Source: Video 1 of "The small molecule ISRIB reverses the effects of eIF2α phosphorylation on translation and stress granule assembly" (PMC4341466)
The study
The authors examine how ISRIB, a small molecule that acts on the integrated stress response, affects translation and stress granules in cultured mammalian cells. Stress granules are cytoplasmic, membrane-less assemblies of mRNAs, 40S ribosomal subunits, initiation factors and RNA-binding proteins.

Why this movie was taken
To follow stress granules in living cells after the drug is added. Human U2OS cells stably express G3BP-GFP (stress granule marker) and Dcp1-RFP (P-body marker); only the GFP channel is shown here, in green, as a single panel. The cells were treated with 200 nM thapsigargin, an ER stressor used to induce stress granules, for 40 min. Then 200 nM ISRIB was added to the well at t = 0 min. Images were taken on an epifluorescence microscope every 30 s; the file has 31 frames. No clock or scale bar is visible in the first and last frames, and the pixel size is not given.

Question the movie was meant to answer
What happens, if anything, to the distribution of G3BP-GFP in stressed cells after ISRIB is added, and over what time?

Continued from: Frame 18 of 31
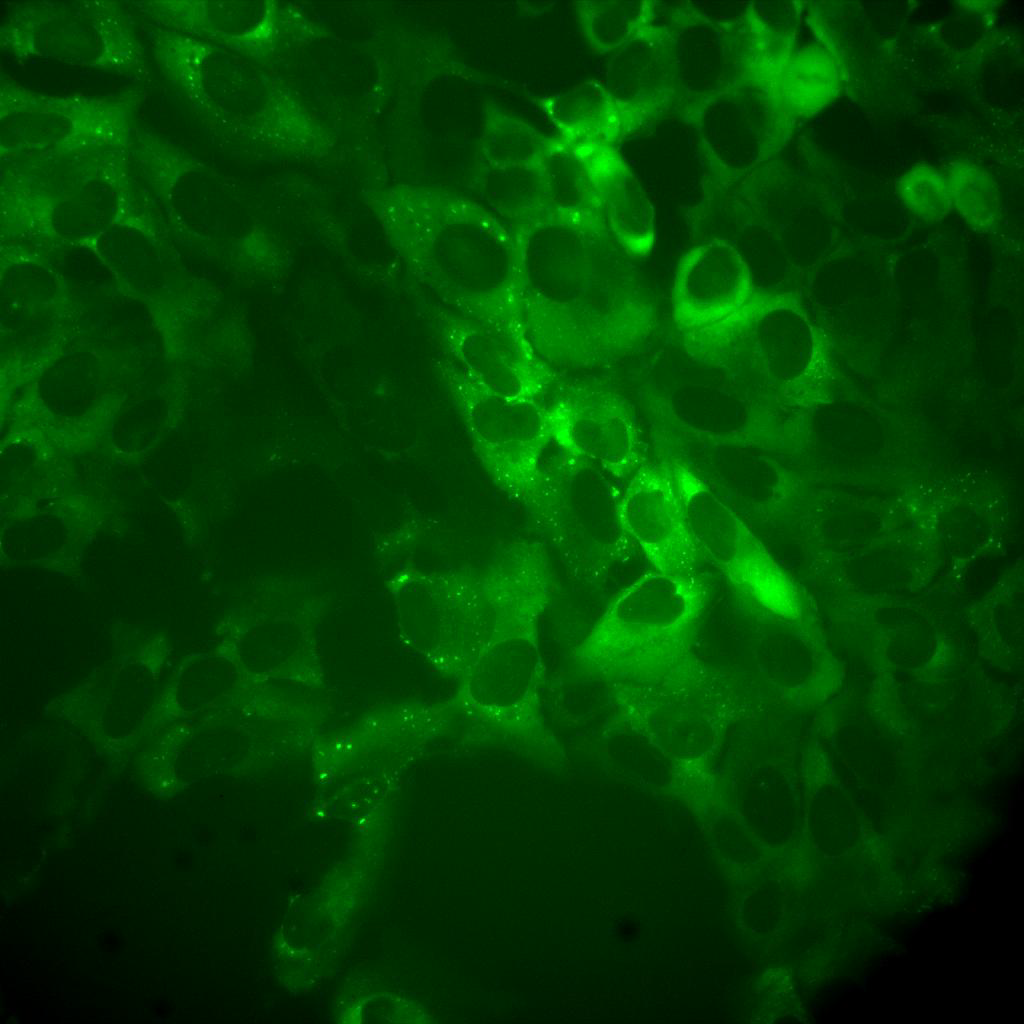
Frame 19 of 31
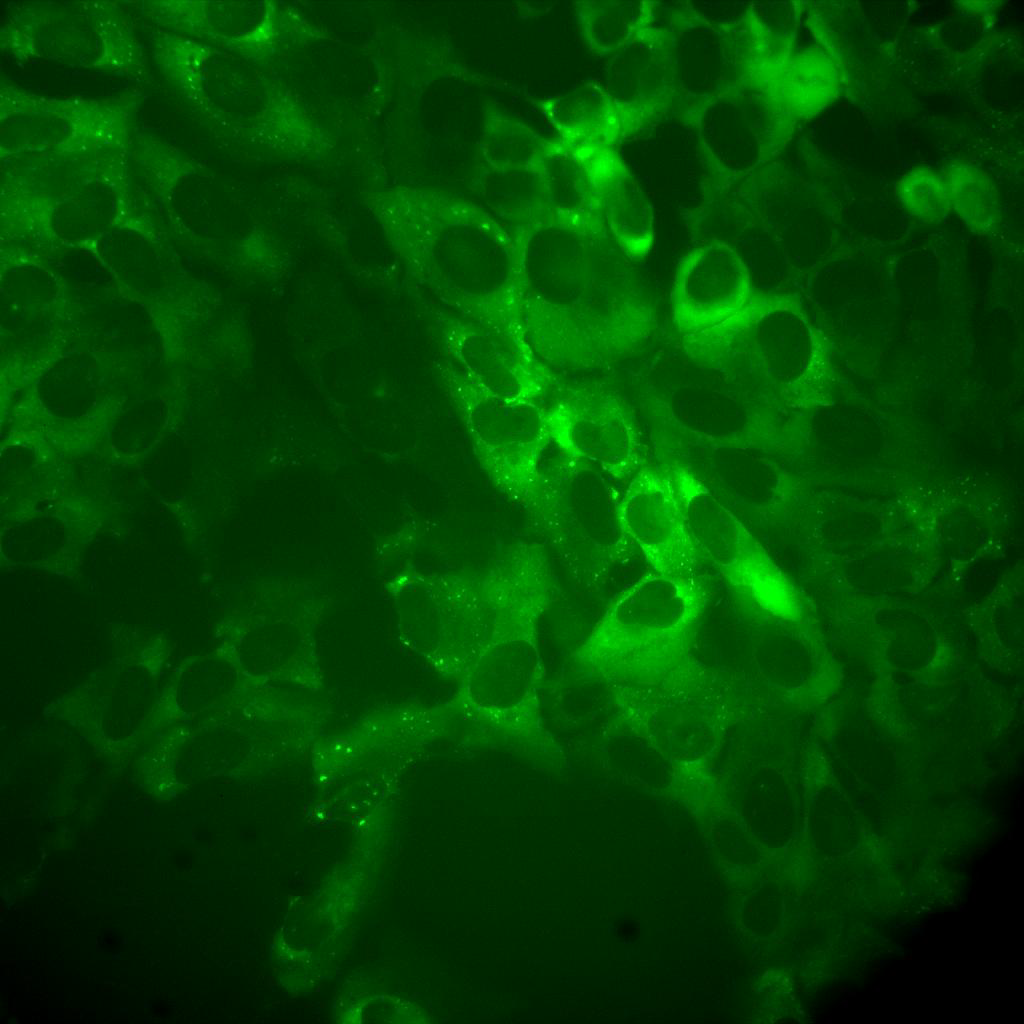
Stress granules keep dissolving at about 9 min after ISRIB was added, with only a small further loss in this 30 s step, but they now stand at about half their starting contrast. G3BP granules weaken most clearly in the cell with the big central nucleus, where one of the two brightest, lying against the nucleus, dims in place. The granule-rich cells near the right edge and at the upper left change no more than flicker. The lower central group keeps many fine puncta.

The brightest granules in the cell beside the cell-free gap still hold their compact shape. Because all these cells share the same medium, uneven drug supply is an unlikely cause of this difference. More likely, those granules began with more mRNA and G3BP, or their cells are recovering initiation more slowly. A few of these bright spots could also be stable G3BP aggregates that do not depend on the initiation block, which would show if they outlast the rest.

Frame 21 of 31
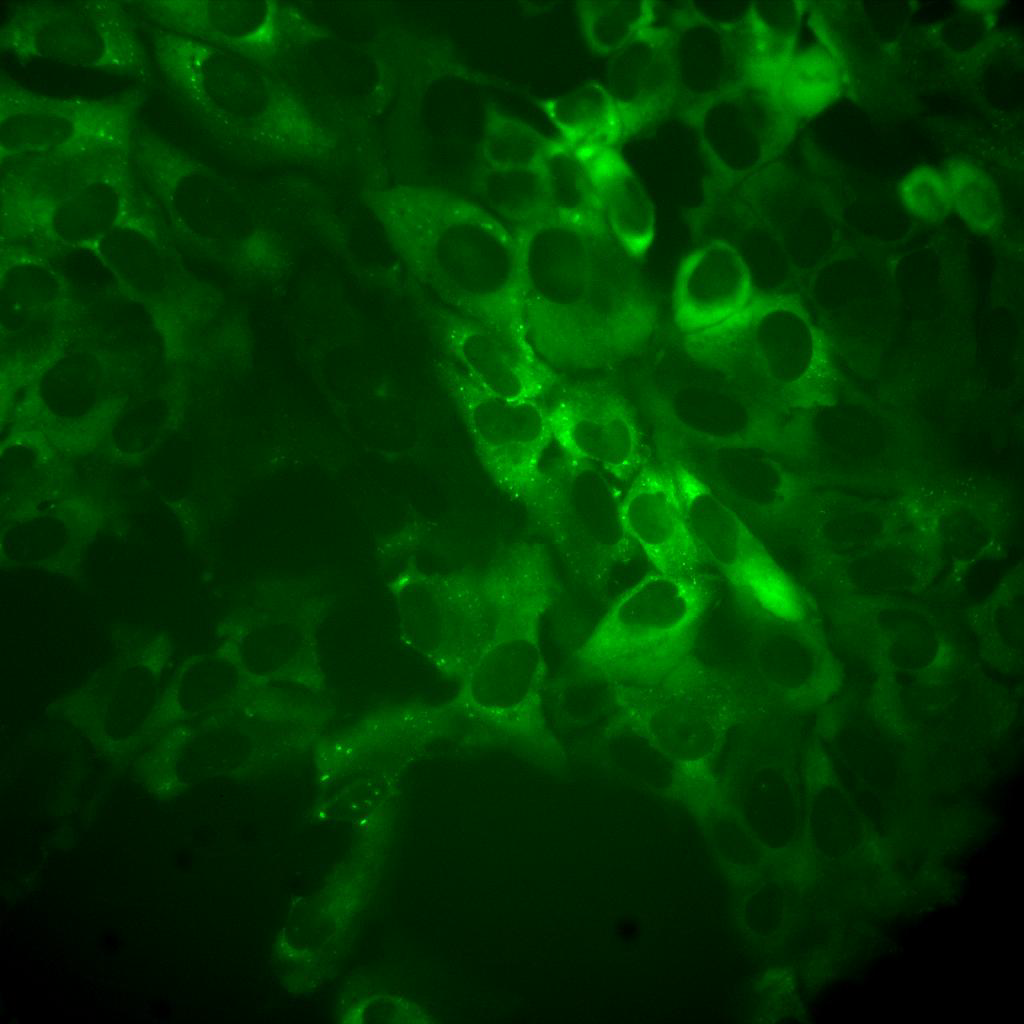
Stress granules dissolve further by about 10 min after ISRIB, and some cells are now close to an even G3BP distribution. In the cell with the big central nucleus, the cytoplasm has become almost smooth, with only weak granules left beside the nucleus. Fine granules also thin out in the cells below it and in the granule-rich cell lower down. The whole field dims, but the cell-free gap loses as much signal as the cytoplasm, so this is background light rather than bleaching of G3BP, and the puncta lose contrast against their own cytoplasm.

The cell bodies and nuclei keep their shape, so the granules are being lost from otherwise intact cells. This fits mRNAs returning to ribosomes until too few remain to hold a G3BP network together. Compact granules persist in the cell beside the cell-free gap, though they have begun to dim, and many small ones remain around the upper nuclei of the central group, so cells are clearing at different rates. A stable subset is still possible.

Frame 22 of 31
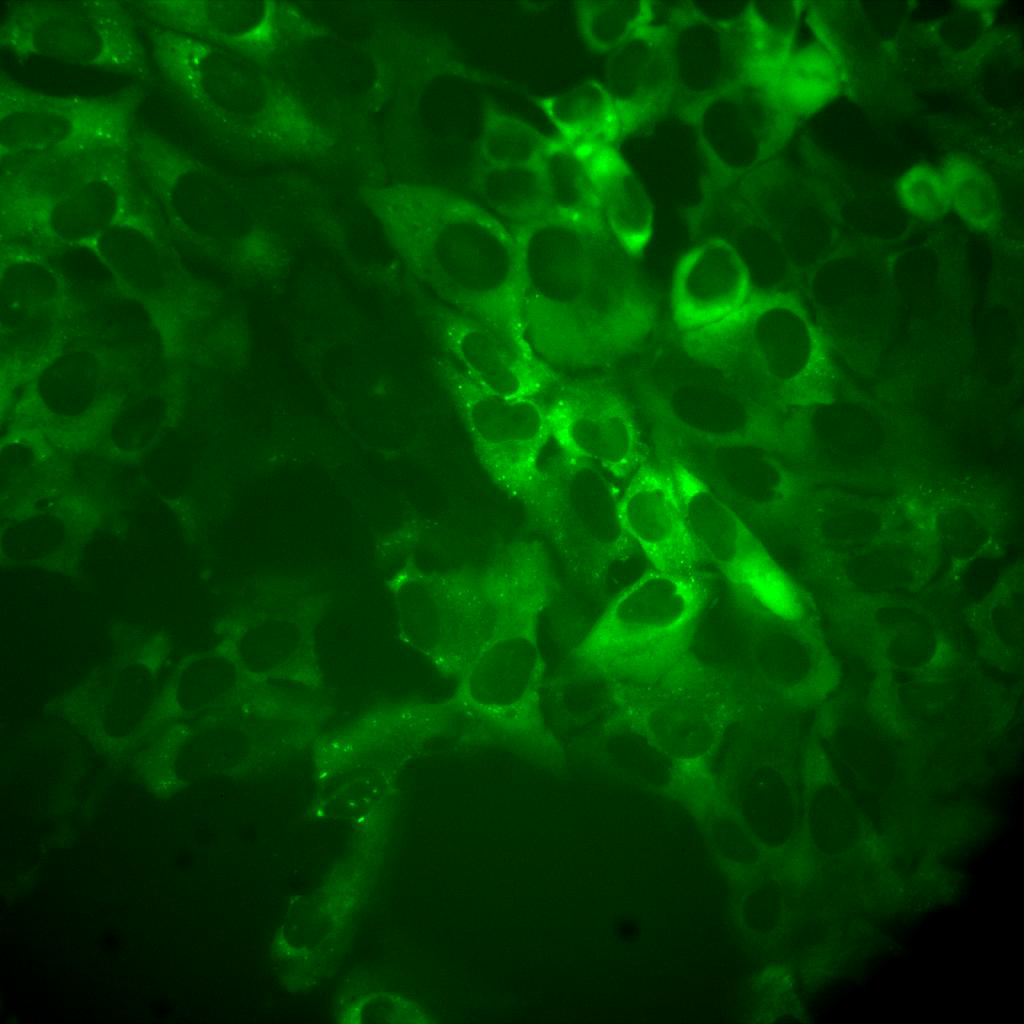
Stress granules lose only a little more G3BP overall in this 30 s step, about 10.5 min after ISRIB, but some of the last large ones come apart. In the cell beside the cell-free gap, one of two neighbouring large granules loosens from a compact body into a ragged cluster of smaller dots. Beside the big central nucleus, the last two granules blur into the cytoplasm around them. Fine G3BP puncta persist around the upper nuclei of the central group. Large granules also break into smaller foci before clearing during recovery from arsenite [PMC5014549], so loss of a large granule here probably proceeds by loosening and fragmenting as well as by shrinking.

The cytoplasm around the big central nucleus stays nearly smooth, with no granules returning, so the earlier loss there was not a passing focus change. Unless the thapsigargin was washed out, its stress signal probably persists. In earlier work on U2OS cells, ISRIB left eIF2α phosphorylation intact while restoring translation [PMC3667625]. Clearing would then mean that ISRIB bypasses the block at eIF2B rather than ending the stress, though this marker cannot show phosphorylation.

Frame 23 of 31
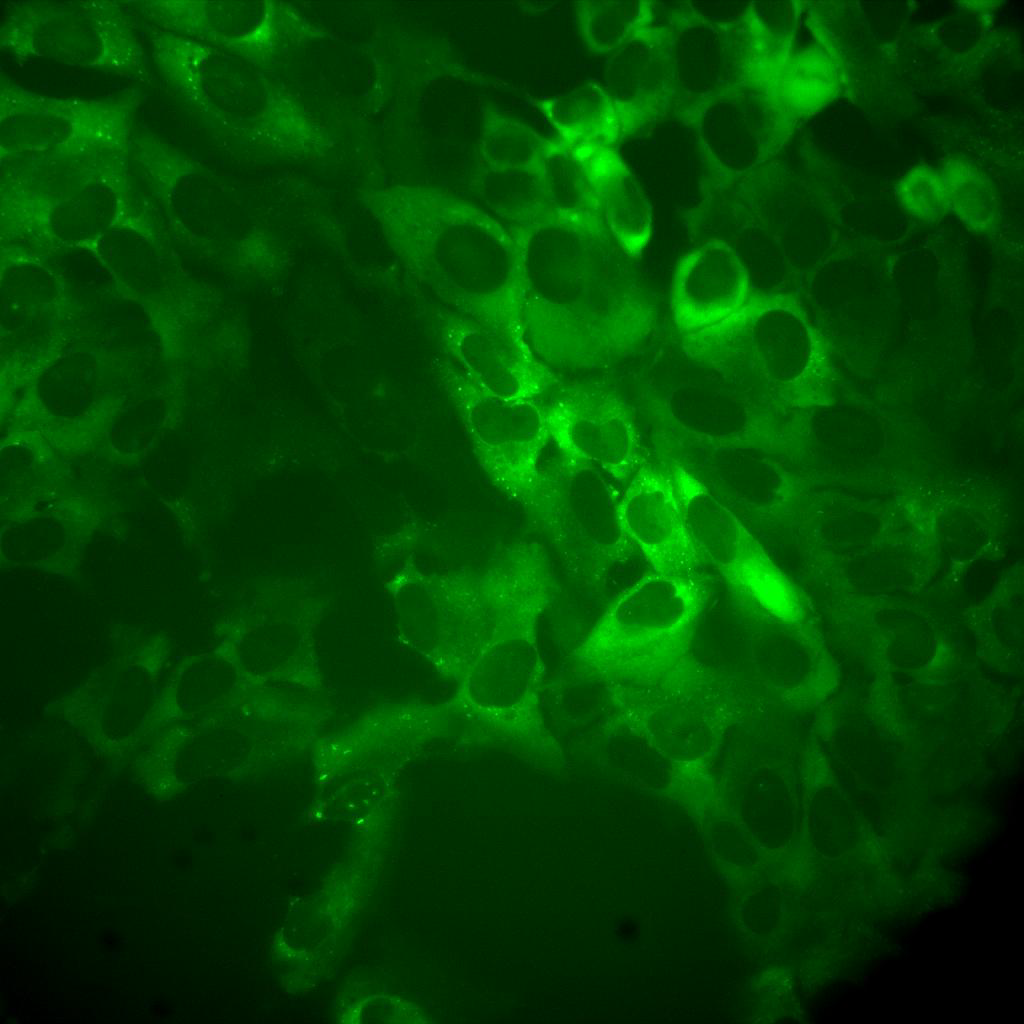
Stress granules lose a little more G3BP by about 11 min after ISRIB, continuing a slow decline that has left about a third of the starting contrast. Fine puncta weaken around the lower nuclei of the central group and in the granule-rich cell below them, where the cytoplasm looks smoother. Nearby diffuse cytoplasm keeps its brightness, so dimming alone does not explain this.

The brighter puncta around the upper central nuclei remain in place. The compact granules in the cell beside the cell-free gap also keep their positions, but they too are dimmer. No new granules appear in cleared or always-diffuse cells, so net assembly has not resumed. As granules shrink, the remaining loss is harder to see, because each carries little G3BP above the cytosolic pool. Some clusters may also be below the resolution of this widefield view, so a smooth cytoplasm does not prove that every mRNA has returned to ribosomes.

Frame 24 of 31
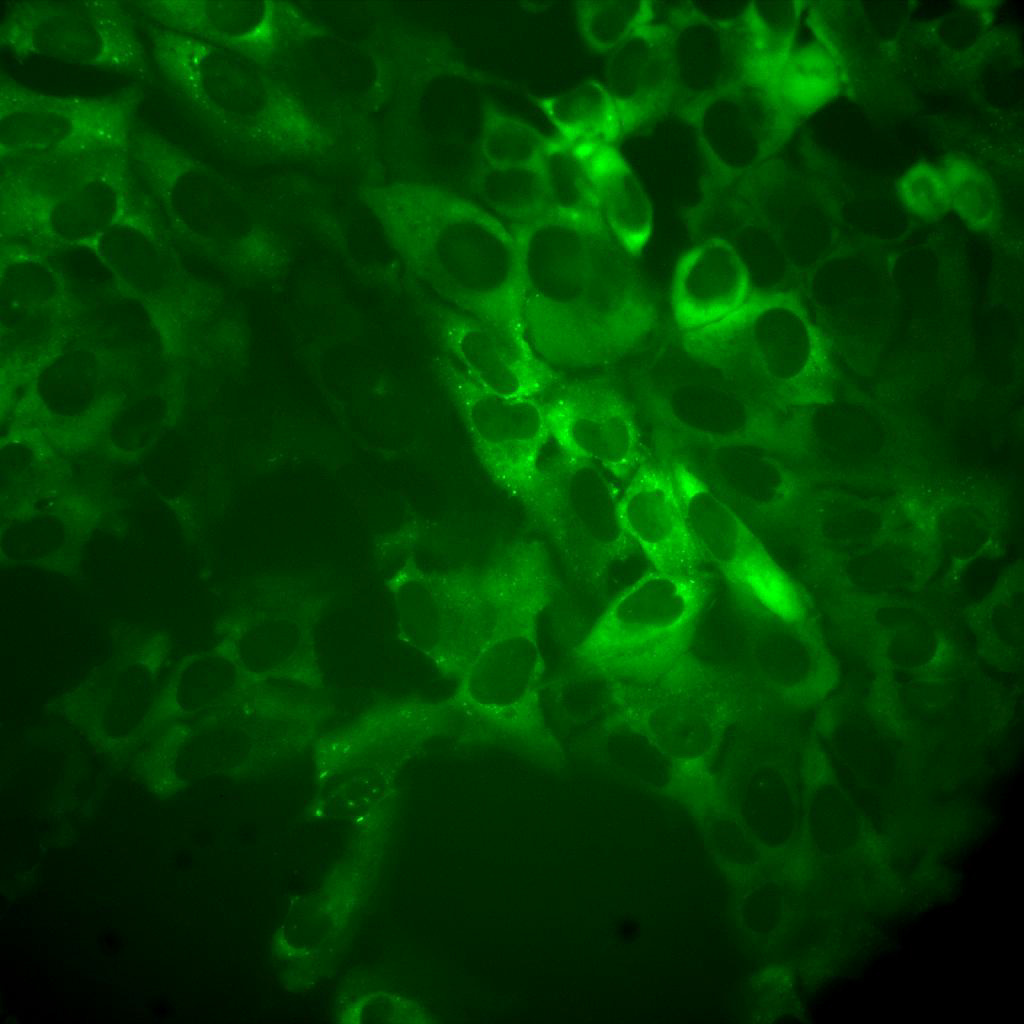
Stress granules show no clear further loss in this 30 s step, about 11.5 min after ISRIB. The G3BP puncta around the upper central nuclei stay in place, and some look slightly crisper, which is within focus flicker rather than regrowth. The compact granules along the cell-free gap also hold, and the cytoplasm around the big central nucleus remains smooth.

The net loss of G3BP is now slow enough that single steps cannot resolve it. The remaining granules may simply be a slow tail of dissolution. Alternatively, if thapsigargin still acts and initiation has recovered only partly in these cells, G3BP entry and exit may be approaching a new balance with smaller granules. Continued fading would favour the slow tail, while a lasting plateau would favour a new balance or a stable subset.

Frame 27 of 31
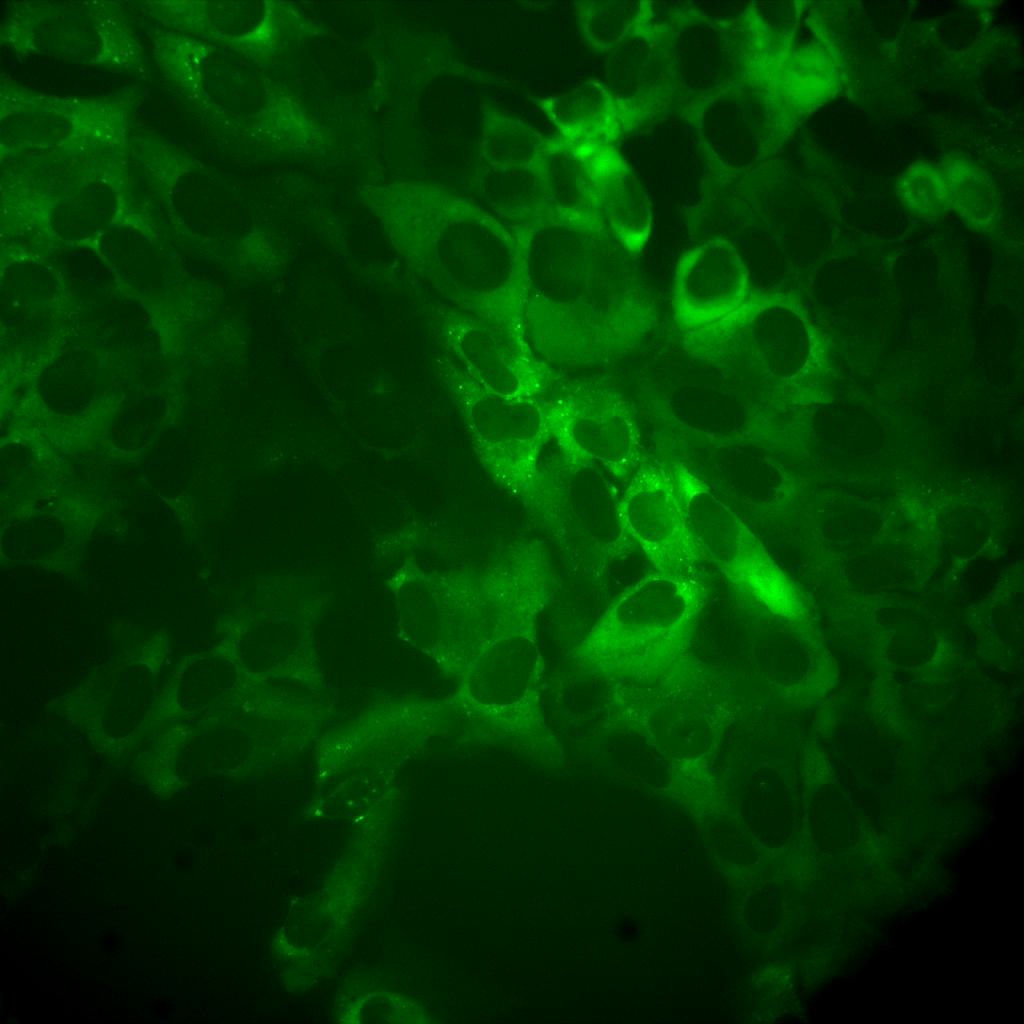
The stress granules that resisted longest keep losing G3BP, about 13 min after ISRIB. In the cell beside the cell-free gap, the puncta at its outer margin dim by about a tenth over these 90 s. The neighbouring pair of formerly large granules in the flat cytoplasm above its nucleus is reduced to a loose patch of fine dots. A small core set stays in place near and over that nucleus. The field also dims, but these granules lose contrast against their own cytoplasm.

This favours a slow tail of dissolution over a stable subset of G3BP aggregates, at least for the granules that fade. They probably held more mRNA, or their cell recovered initiation later, so their network took longer to thin out. Puncta around the upper central nuclei change little beyond flicker, so a partial balance between G3BP entry and exit remains possible there. Cleared cells stay smooth, with no sign of granules re-forming.

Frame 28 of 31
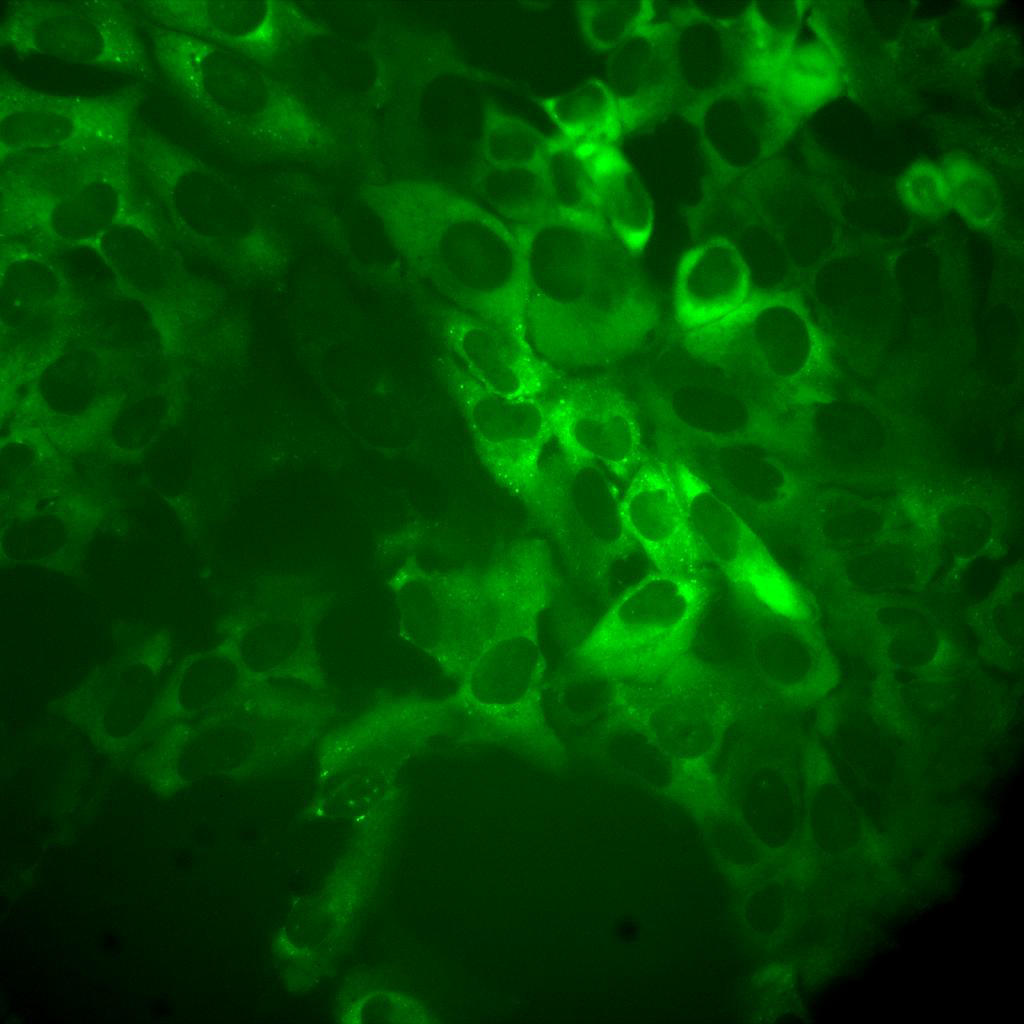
The stress granules show little change in this 30 s step, about 13.5 min after ISRIB. The same small G3BP puncta remain around the upper central nuclei, and the core set in the cell beside the cell-free gap stays in place. The whole field brightens, but so do nuclei and the cell-free gap, so this is illumination or background rather than G3BP released into the cytosol.

The granules in the gap cell do not recover as the field brightens. Relative to diffuse cytoplasm they are, if anything, slightly weaker, so their fading was real loss of G3BP rather than a dim frame, which supports a slow tail of dissolution there. Cells that cleared earlier, including the one with the big central nucleus, stay smooth even in the brighter image. Their G3BP has therefore not detectably reassembled, which fits initiation staying restored. Around the upper central nuclei, the residual puncta could still be either a slow tail or a partial balance.

